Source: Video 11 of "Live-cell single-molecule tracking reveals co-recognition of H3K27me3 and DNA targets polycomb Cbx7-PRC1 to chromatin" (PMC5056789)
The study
The authors track individual Cbx proteins (Cbx2, 4, 6, 7 and 8), subunits of the Polycomb complex PRC1, in living mouse embryonic stem cells, and use knockout lines and mutants to ask how these proteins are targeted to chromatin.

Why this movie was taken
It is one of a set filming each Cbx protein in Eed knockout cells. Eed is a core component of PRC2, the enzyme complex that makes the histone mark H3K27me3. The cells stably express Cbx6 fused to HaloTag at basal level, sparsely labelled with the dye JF549, so spots are meant to be single HaloTag-Cbx6 molecules (shown in green, a display colour). No separate marker for DNA or the nucleus is shown. Single panel, inclined (HILO) illumination, one 2D image plane, 30 ms per frame without gaps; 500 frames, printed clock 0 to 14970 ms. Scale bar 2 µm.

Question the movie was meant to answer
In cells lacking Eed, how do single Cbx6 molecules move, and what share of them is stationary, slowly moving or fast moving?

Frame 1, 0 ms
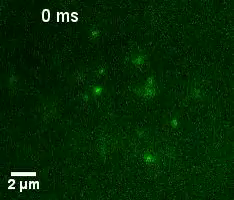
Cbx6 is one of five Cbx subunits that take turns in canonical PRC1, the Polycomb complex that helps compact and silence chromatin. From other work, PRC2 writes H3K27me3 and the chromodomains of some Cbx proteins read it. Cbx6 may be the exception: its chromodomain did not bind that mark in vitro, and in embryonic stem cells its recruitment did not need PRC2 (PMC5663739). Without Eed, PRC2 cannot maintain H3K27me3, so this experiment asks how much Cbx6 still holds on to chromatin. A bound molecule should only jiggle with the chromatin fibre, whereas a free one moving at a few µm²/s would cover more than half a micrometre per 30 ms frame.

At this instant about ten HaloTag-Cbx6 signals are visible, most scattered over an area roughly 10 µm across, which probably corresponds to one nucleus, though its edge is unmarked. A few are compact and bright, as expected for molecules that stayed nearly still during the exposure, and so are candidates for chromatin binding. Others are dim or spread over about 1 µm, perhaps because Cbx6 moved during the exposure, lay out of focus, or sat close to another labelled molecule. One frame cannot separate bound from mobile Cbx6; persistence in place over the next frames will.

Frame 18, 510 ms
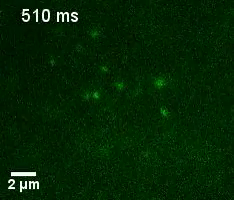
A minority of Cbx6 still holds to something nearly immobile in these Eed-null cells, while most of the labelled molecules exchange quickly. Three of the original signals stay within about 0.3 µm of their starting points for 510 ms, one near the top of the probable nucleus and two nearer its middle. That is far too confined for free diffusion, so they are probably bound to chromatin without PRC2-made H3K27me3, perhaps through DNA, RNA or PRC1 partners.

Beside the lowest of these, a brighter Cbx6 appears at 300 ms and keeps within about 0.3 µm through 510 ms. Toward the nuclear periphery, another emerges at about 330 ms, stays within 0.3 µm until 450 ms and then shifts about 0.5 µm, suggesting a slow state with brief binding. A neighbour there roams more than 1 µm in the same time, as expected for a mobile molecule. Elsewhere, signals come and go between sampled frames, as expected for fast molecules crossing the thin focal plane, though dye blinking or bleaching could also end a signal.

The brightest compact spot at 0 ms was gone by 90 ms, so compactness alone was a poor guide to binding.

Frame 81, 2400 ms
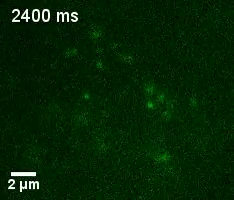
Some Cbx6 stays bound for seconds, not just fractions of a second, in these Eed-null cells. The molecule near the top of the probable nucleus and the lowest of the original three remain within about 0.2 µm of their places from 0 to 2400 ms, and nearly every frame shows them. Free Cbx6 would have wandered several micrometres, so binding to chromatin that moves little is the likely cause, and so unbroken a signal leaves little room for unseen refilling. Nonspecific sticking cannot be ruled out from stillness alone.

Other attachments are shorter. The brighter neighbour of the lowest molecule leaves its place after 540 ms. A dim Cbx6 toward the middle holds from about 150 to 1530 ms, then is lost through release, bleaching or loss of focus. The other mid-nuclear molecule stays put for 2.1 s, until 2160 ms, while a second Cbx6 passes about 0.8 µm away. In the next frame its nearest signal lies about 0.6 µm off, and from then on it wanders, fitting release into a slow state or replacement.

One bright Cbx6 pauses within about 0.1 µm from 1380 to 1590 ms. Most other signals change position between samples, consistent with a large mobile pool. Several newly grouped signals at 2400 ms cannot yet be called bound.

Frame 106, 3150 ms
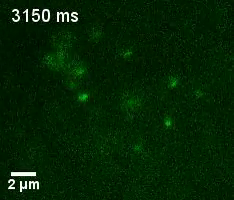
The same two original Cbx6 attachments outlast another 750 ms of exchange, so binding without Eed can last at least 3.1 s. The top signal stays within about 0.2 µm of its place, though dimmer and broader, probably sliding slightly out of focus. The lower attachment is equally steady. At 3150 ms it is brighter and elongated, but its centre shifts by less than 0.2 µm and is back in place in the next frame, probably because a second Cbx6 passes alongside.

The cluster that appeared at 2400 ms was not bound: its signals rearranged by 2520 ms. A possible slow state appears on that side, where a signal drifts about 0.6 µm from 2640 to 2910 ms, and in the upper nucleus, where one stays within roughly 1 µm from 2790 to 3150 ms. Both are too slow for free diffusion if each is one molecule, and may reflect repeated brief contacts with chromatin. Signals lower down shift 2 to 3 µm between some samples, fitting free Cbx6 or different molecules entering focus.

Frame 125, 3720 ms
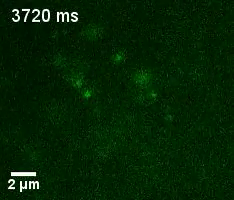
The most secure Cbx6 attachment persists without Eed, now for about 3.7 s if one molecule has stayed bound. The lower attachment remains within about 0.15 µm through 3720 ms. A separate Cbx6 signal shows 0.7 µm beside it at 3540 ms, on the side toward which the signal was stretched at 3150 ms. This favours a passing neighbour over movement of the bound molecule. The top attachment also stays in place, but it fades and broadens gradually, as expected if the molecule moves out of focus while still held; other molecules overlap it from about 3700 ms.

On the opposite side, a signal holds within about 0.4 µm from 3420 to 3720 ms, a possible new attachment. Below it, Cbx6 stays within roughly 0.8 µm throughout but shifts back and forth in small steps, perhaps through repeated chromatin contacts or by different molecules visiting one region. The possible slow molecule in the upper nucleus does not stay confined: signals there now shift more than 1 µm between some samples, indicating faster movement or replacement. A new Cbx6 arrives there at 3690 ms and cannot yet be called bound.

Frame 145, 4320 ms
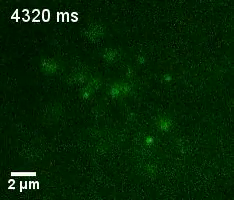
Cbx6 without Eed now shows several degrees of retention side by side, not a simple split between bound and free. The lower attachment still keeps within about 0.2 µm through 4320 ms, so it may have lasted about 4.3 s. It is dimmer than at 3810 ms, more like slight movement out of focus than bleaching, which for a single dye is abrupt. The top signal stays broad and dim, within about 0.4 µm.

On the opposite side, a compact Cbx6 signal stays within roughly 0.5 µm until 4110 ms and is gone by 4230 ms, through release, bleaching or loss of focus. Below it, another holds almost still until 3930 ms, shifts about 0.7 µm by 4020 ms, then wanders within roughly 0.5 µm. In the upper nucleus, the Cbx6 that arrived at 3690 ms shifts about 0.6 µm at 3930 ms, then stays within about 0.3 µm as a broader signal, probably binding slightly out of focus. These shifts could be release and quick rebinding, though a replacement molecule would look similar.

A bright, compact signal low in the nucleus is new at 4320 ms and cannot yet be called bound.

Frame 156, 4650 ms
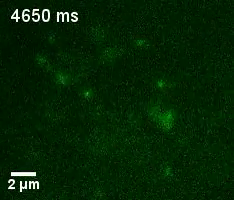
Cbx6 without Eed shows long, brief and loose retention together. The lower attachment stays within about 0.15 µm to 4650 ms, so one molecule may have been bound for about 4.6 s. Another Cbx6 signal touches it at 4500 ms, lies 0.7 µm away at 4530 ms and is missing by 4590 ms, while the bound one stays put. Two broad signals near the top also persist, probably bound slightly out of focus.

The clearest brief hold is at the bottom of the nucleus. Cbx6 there moves less than 0.1 µm from 4380 to 4530 ms, dims and shifts about 0.3 µm by 4590 ms, then appears about 0.7 µm further away at 4650 ms, fitting release from chromatin, though a replacement is possible.

The bright signal new at 4320 ms was not stably bound: it shifts 0.6 to 0.9 µm between most samples and is missing at 4650 ms. Above it, Cbx6 stays within about 0.5 µm until 4590 ms, then its signal broadens, perhaps as other molecules arrive or it moves.

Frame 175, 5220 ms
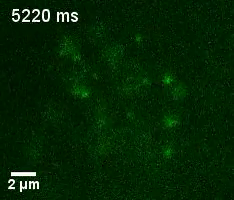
Cbx6 without Eed continues to combine firm holding with retention that shifts in steps. The lower attachment stays within about 0.3 µm through 5220 ms, so one molecule may have been bound for about 5.2 s. The two broad signals near the top also persist.

On the opposite side, Cbx6 keeps within about 0.5 µm until 4950 ms, lies about 0.6 µm away by 5010 ms, then holds within roughly 0.1 µm through 5220 ms. Brief release and rebinding could explain this, but a dim second signal about 0.8 µm beside it at 4950 ms makes replacement as likely. Below it, the broad 4650 ms signal resolves into two compact ones by 4680 ms, favouring an overlapping neighbour; from 4830 ms the main signal stays within about 0.6 µm, loosely held.

A Cbx6 site at the left upper edge holds from 4650 to 4830 ms, is lost at 4890 ms and returns at 4980 ms, through blinking, focus or revisiting. At the bottom, signals separated by about 1 to 3 µm fit mobile or exchanging Cbx6.

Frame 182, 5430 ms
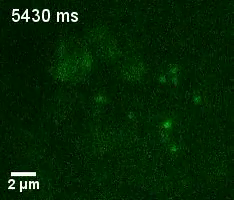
The longest in-focus Cbx6 attachment ends here. The lower attachment is still bright and in place at 5280 ms, about 5.3 s after the movie began with it already bound, and one frame later it is gone. Its signal falls to background in a single step, as a single dye should, through either release from chromatin or bleaching, so 5.3 s is only a minimum binding time. A signal about 1.5 µm away at 5430 ms may be another molecule.

On the opposite side, one Cbx6 holds within about 0.3 µm until 5370 ms, then its signal stretches and resolves into two. A neighbour drifts toward it by roughly 1.3 µm in 210 ms, fitting an intermediate, slowed state. Farther out, a signal covers about 1.6 µm from 5220 to 5280 ms, as expected for mobile Cbx6.

At the bottom, Cbx6 holds almost still from 5310 to 5400 ms, then shifts about 0.4 µm. A dim mid-nuclear signal stays at one spot where it has shown since about 3800 ms, a long but faint attachment. The broad left signal flickers from frame to frame, yet averaged over time it is a ring about 1.5 µm across that keeps its place, as expected for Cbx6 held well out of focus, with mobile molecules crossing it.

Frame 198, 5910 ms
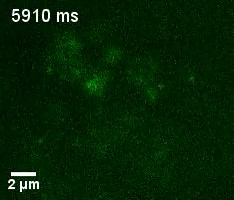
Without Eed, no bright compact Cbx6 attachment replaces the long one that ended, and the in-focus contacts are mostly brief or loose. The exception is faint: the dim mid-nuclear signal holds within about 0.2 µm until about 5790 ms, some 2 s after it was first clear, then drops within a few frames through release, bleaching or loss of focus. At the bottom, Cbx6 moves about 0.3 µm, then 0.5 µm, then 0.9 µm between samples, and is missing by 5760 ms; its broadening at 5670 ms suggests it was leaving the focal plane after release.

Near the top, both broad signals keep their places to 5910 ms, one within about 0.3 µm, and may still be bound out of focus. On the left, the brightest point shifts more than 1 µm in 60 to 90 ms, fitting mobile, defocused Cbx6 passing over the broad ring beneath. That ring stays centred in nearly the same place, so a molecule held out of focus probably lies there as well.

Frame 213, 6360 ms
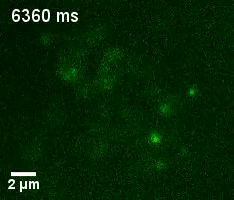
Cbx6 without Eed is still held at a few sites while most signals turn over around them. The broad signal near the top keeps within about 0.2 µm through 6360 ms, strengthening the case for an attachment just out of focus. On the opposite side, a dim Cbx6 stays within about 0.3 µm from 5910 to 6300 ms, a short attachment of about 390 ms, then is missing at 6360 ms through release, bleaching or loss of focus.

Other molecules are held more loosely. The central Cbx6 sharpens into focus by 6060 ms, shifts about 0.4 µm by 6120 ms, then blurs away. At the outer edge, a compact signal moves roughly 0.7 µm between samples from 6210 to 6360 ms, probably a slow state.

Low in the nucleus, the bright 6000 ms signal gives way to a dimmer one about 1.7 µm away 60 ms later, fitting free Cbx6 or a replacement. The bright signal new at 6360 ms cannot yet be called bound.

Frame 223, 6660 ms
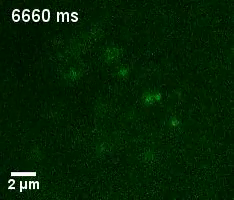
Cbx6 without Eed shows a clear pause and departure here. At the outer edge, the compact signal stays within about 0.3 µm from 6360 to 6570 ms, shifts about 0.5 µm in the next 30 ms and is missing by 6660 ms. That sequence fits a molecule in the slow state binding chromatin for at least 210 ms and then letting go, unlike an abrupt bleaching loss.

The bright signal low in the nucleus was not stably bound: at 6420 ms it is a dimmer streak about 0.9 µm long, probably Cbx6 moving within one exposure, and it is gone by 6450 ms. Later signals there lie about 2 µm apart in consecutive frames, more likely different molecules entering focus than one moving.

The broad signal near the top stays within about 0.4 µm and may still be bound. Its neighbour below shifts about 0.9 µm and sharpens by 6660 ms, perhaps as one molecule enters focus or another replaces it.

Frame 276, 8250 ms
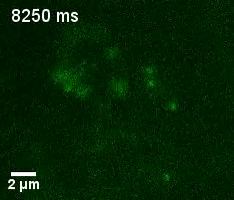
Cbx6 without Eed keeps one firm hold near the top of the probable nucleus while most other molecules move or exchange. The broad signal there stays within about 0.3 µm to 8250 ms with steady brightness, so chromatin binding slightly out of focus may now have lasted about 4.3 s, since the molecule settled at 3930 ms. The sharp neighbour below it is missing by 6930 ms, so it was not stably held.

On the left, a compact Cbx6 stays within about 0.4 µm from 6600 to 7290 ms, then leaves a broad haze about 1.5 µm across that keeps its place, more like a molecule held far out of focus than a spreading group. On the opposite side, a signal lies within roughly 1 µm in almost every frame from 6930 to 8250 ms, shifting mostly by less than 0.4 µm per frame. That is too confined for free Cbx6 and fits a slow state with repeated binding, although neighbours join it after 7500 ms and could replace it. Low in the nucleus, a dim signal holds within about 0.4 µm from 7170 to 7770 ms, a short attachment of about 600 ms, then disappears.

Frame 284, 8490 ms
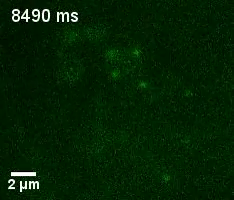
Cbx6 without Eed gives its steadiest new hold at the bottom, where one compact signal stays within about 0.15 µm through 8490 ms, having settled at about 8130 ms. Free Cbx6 could not do this, so chromatin binding for at least 360 ms is likely, though it lies far enough from the others that it may be outside this nucleus, whose edge is unmarked. The broad signal near the top also stays within 0.2 µm, extending that possible attachment to about 4.6 s.

Below it, a dim molecule holds from 8340 to 8400 ms, shifts about 0.35 µm by 8460 ms and holds again, perhaps a short hop. Of the two signals opposite, one wanders about 1.8 µm in 240 ms, slowing briefly around 8370 to 8400 ms, fitting intermediate mobility with transient contacts. The other ends only 0.7 µm away, but blurs midway, so replacement is possible.

The bright left cluster and the broad central signal disperse by 8340 ms, as expected for mobile Cbx6. A fainter ring remains on the left in its old place, probably a molecule held out of focus.

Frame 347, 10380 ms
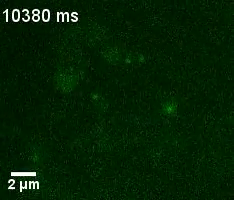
Cbx6 without Eed sets up a firm new hold in mid-nucleus while older ones end. A compact Cbx6 appears to the left of the site at 10020 ms and signals move about 0.6 to 1.4 µm per frame nearby, until one settles at 10140 ms and stays within about 0.15 µm through 10380 ms. If these are one molecule, this is diffusion ending in binding, though different molecules could produce the same sequence.

On the left, a compact signal stays near one spot from 8640 to 9660 ms but wanders over almost 1 µm, so it is loosely held or slow, not firmly bound. At the outer edge on the opposite side, Cbx6 keeps within about 0.5 µm from 8490 to 9120 ms, appears roughly 0.8 µm away at 9390 ms and is missing by 9750 ms, fitting release or replacement.

The broad signal near the top is unbroken, so it could have lasted about 6.4 s; its elongation at 9420 ms comes from an overlapping neighbour. That neighbour holds within about 0.2 µm from 9450 to 9840 ms, sharpening as if entering focus, then moves away by 9900 ms. The bottom attachment ends after 8730 ms, about 600 ms after it began.

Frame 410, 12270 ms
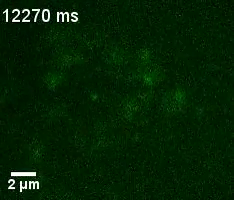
Cbx6 without Eed keeps its firm mid-nuclear hold: the small signal lies within about 0.15 µm of one spot in almost every frame to 12270 ms. Chromatin binding for about 2.1 s since it settled at 10140 ms is likely, even as brighter, mobile neighbours pass.

Other contacts are shorter or looser. In the upper nucleus, one Cbx6 holds within about 0.15 µm from 10440 to 10890 ms, shifts about 0.6 µm and pauses again until about 11070 ms, fitting release and quick rebinding. On the opposite side, a bright Cbx6 stays within about 0.2 µm until 11040 ms, then gives way to a broad disc about 0.6 µm away that keeps its own place from about 11250 ms, perhaps the same molecule defocusing after a shift, with others passing over it. Below it, signals seem to return to one site at 10680 and 11010 ms, and to another at 11640 and 11940 ms, but each moves about 0.8 µm away in between, so they are loosely retained, not bound.

The broad signal near the top never disappears. It widens and fades gradually and brightens only while other molecules cross it, so one attachment drifting further out of focus, now about 8.3 s old, explains it better than repeated visits.

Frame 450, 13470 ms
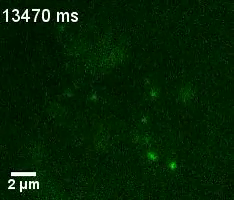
Cbx6 without Eed extends its mid-nuclear hold. The small signal there lies within about 0.2 µm of its place to 13470 ms, so one molecule may have been bound to chromatin for about 3.3 s since 10140 ms, still without PRC2-made H3K27me3. Two dim signals below also settle: one is followed from 12540 ms and the other appears abruptly at about 12660 ms, and both stay within about 0.2 µm.

Of two bright, compact signals low in the nucleus, one stays within 0.1 µm in every frame from 13200 to 13470 ms, so it is probably newly bound. The other wanders about 0.6 µm after 13260 ms and holds only from 13380 ms, so it is a slower or briefly pausing molecule.

Around them, Cbx6 moves or exchanges. A bright signal above has its nearest bright counterpart about 1.8 µm away 210 ms later, fitting movement or replacement. The broad disc on that side keeps its place until about 13050 ms, then gives way to shifting signals. The left signals stay nearby until 12660 ms, then disperse. In the upper nucleus the signal is now very diffuse, but it remains centred on its old place, which fits an attachment of about 9.5 s seen far out of focus.

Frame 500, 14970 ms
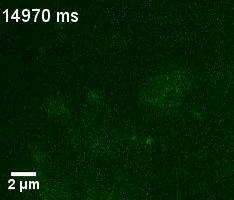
Cbx6 without Eed ends the movie still held at several small sites, although other contacts break. The long mid-nuclear hold stays within about 0.2 µm to 14970 ms, about 4.8 s after it began and still unbroken. A second mid-nuclear Cbx6 creeps about 0.6 µm over more than 1 s, slow enough to be bound to moving chromatin, and is missing after 14850 ms. In the pair below, one signal stays within about 0.2 µm, now for about 2.3 s, while its neighbour is obscured near 14220 ms by a bright visitor.

The very broad signal in the upper nucleus vanishes abruptly at about 13850 ms, nearly 10 s after it settled. So sudden an end fits bleaching or release of one defocused molecule better than a dispersing group.

Above the second mid-nuclear site, Cbx6 stays within 0.3 µm from 13380 to 14790 ms, then only a haze about 4 µm wide remains, probably defocused Cbx6. The steadier of the two bright low attachments lasts about 390 ms and leaves by 13590 ms. Another Cbx6 shifts 0.3, then 0.8 µm between samples, fitting slow motion.

So seconds-long retention can occur without PRC2-made H3K27me3, but this movie alone cannot show how much Eed loss reduces it.

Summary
Cbx6 is a PRC1 subunit, and in cells without Eed chromatin should lack the H3K27me3 mark. In this movie, Cbx6 signals hold nearly still, drift slowly or move too fast to follow. About ten signals are visible at 0 ms, and three of them stay within about 0.3 µm until 510 ms. One of these three is the clearest attachment: it is there from the first frame and vanishes in one step after 5280 ms, giving at least 5.3 s. Release or bleaching could have ended it.

Most other in-focus holds last about 0.2 to 2 s. Another firm mid-nuclear hold begins at 10140 ms, after signals moving 0.6 to 1.4 µm per frame, and is still present at 14970 ms. Two broad signals near the top also stay put, one from 0 ms to at least 9 s and one from 3930 ms until an abrupt loss at about 13850 ms, probably Cbx6 held out of focus. One Cbx6 slows, pauses from 6360 to 6570 ms, shifts and leaves. Throughout, most other signals move or exchange. Signals become slightly fewer overall, probably partly through bleaching.

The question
The movie answers this partly. It shows stationary Cbx6 (0 to 5280 ms; 10140 to 14970 ms), probable slow motion (about 1.3 µm in 210 ms, 5220 to 5430 ms) and probable fast motion (about 1.6 µm in 60 ms, 5220 to 5280 ms).

It does not give the shares. About 30% of the signals detected per frame belong to holds of at least 240 ms, against about 90% in the companion H2A-HaloTag movie. This is not a bound fraction: fast molecules blur and leave focus, while bound ones are easy to see. In the companion HaloTag-NLS movie the figure is also near 30%, mostly from two fixed spots, one lasting 4 s, so nonspecific sticking can mimic a hold. The companion wild-type Cbx6 movie shows seconds-long holds too, but one movie each cannot show what Eed loss changes. Reliable shares need tracking across many cells, with correction for focus loss and bleaching.

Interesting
1. Some sites hold Cbx6 for about 5 s. DNA, RNA, PRC1 partners or another histone mark could anchor it without H3K27me3, in line with other work in which Cbx6 recruitment did not need PRC2 (PMC5663739). I am fairly sure of the holding, but not of the anchor, since a HaloTag-NLS spot can hold for 4 s. Test chromodomain and PRC1-binding mutants in these cells against HaloTag-NLS, using longer frame intervals to separate release from bleaching.

2. Held molecules sometimes shift 0.3 to 0.7 µm and hold again (10440 to 11070 ms; 4920 to 5220 ms). This could be hopping with quick rebinding, which would keep Cbx6 searching locally. My confidence is low to moderate, because chromatin motion or replacement fits too, and a second signal lies nearby in the earlier case. Test with sparser labelling, 3D tracking and a second marker on chromatin.

3. The longest holds are out of focus. The upper signal keeps its place for nearly 10 s and ends abruptly, like one molecule and unlike repeated visits. Stationary H2A signals last up to 9.8 s, so bleaching may limit what can be seen. My confidence is moderate that it is one held molecule, and low that it sits on chromatin. Test by imaging several planes at once with Ring1B as a second marker.

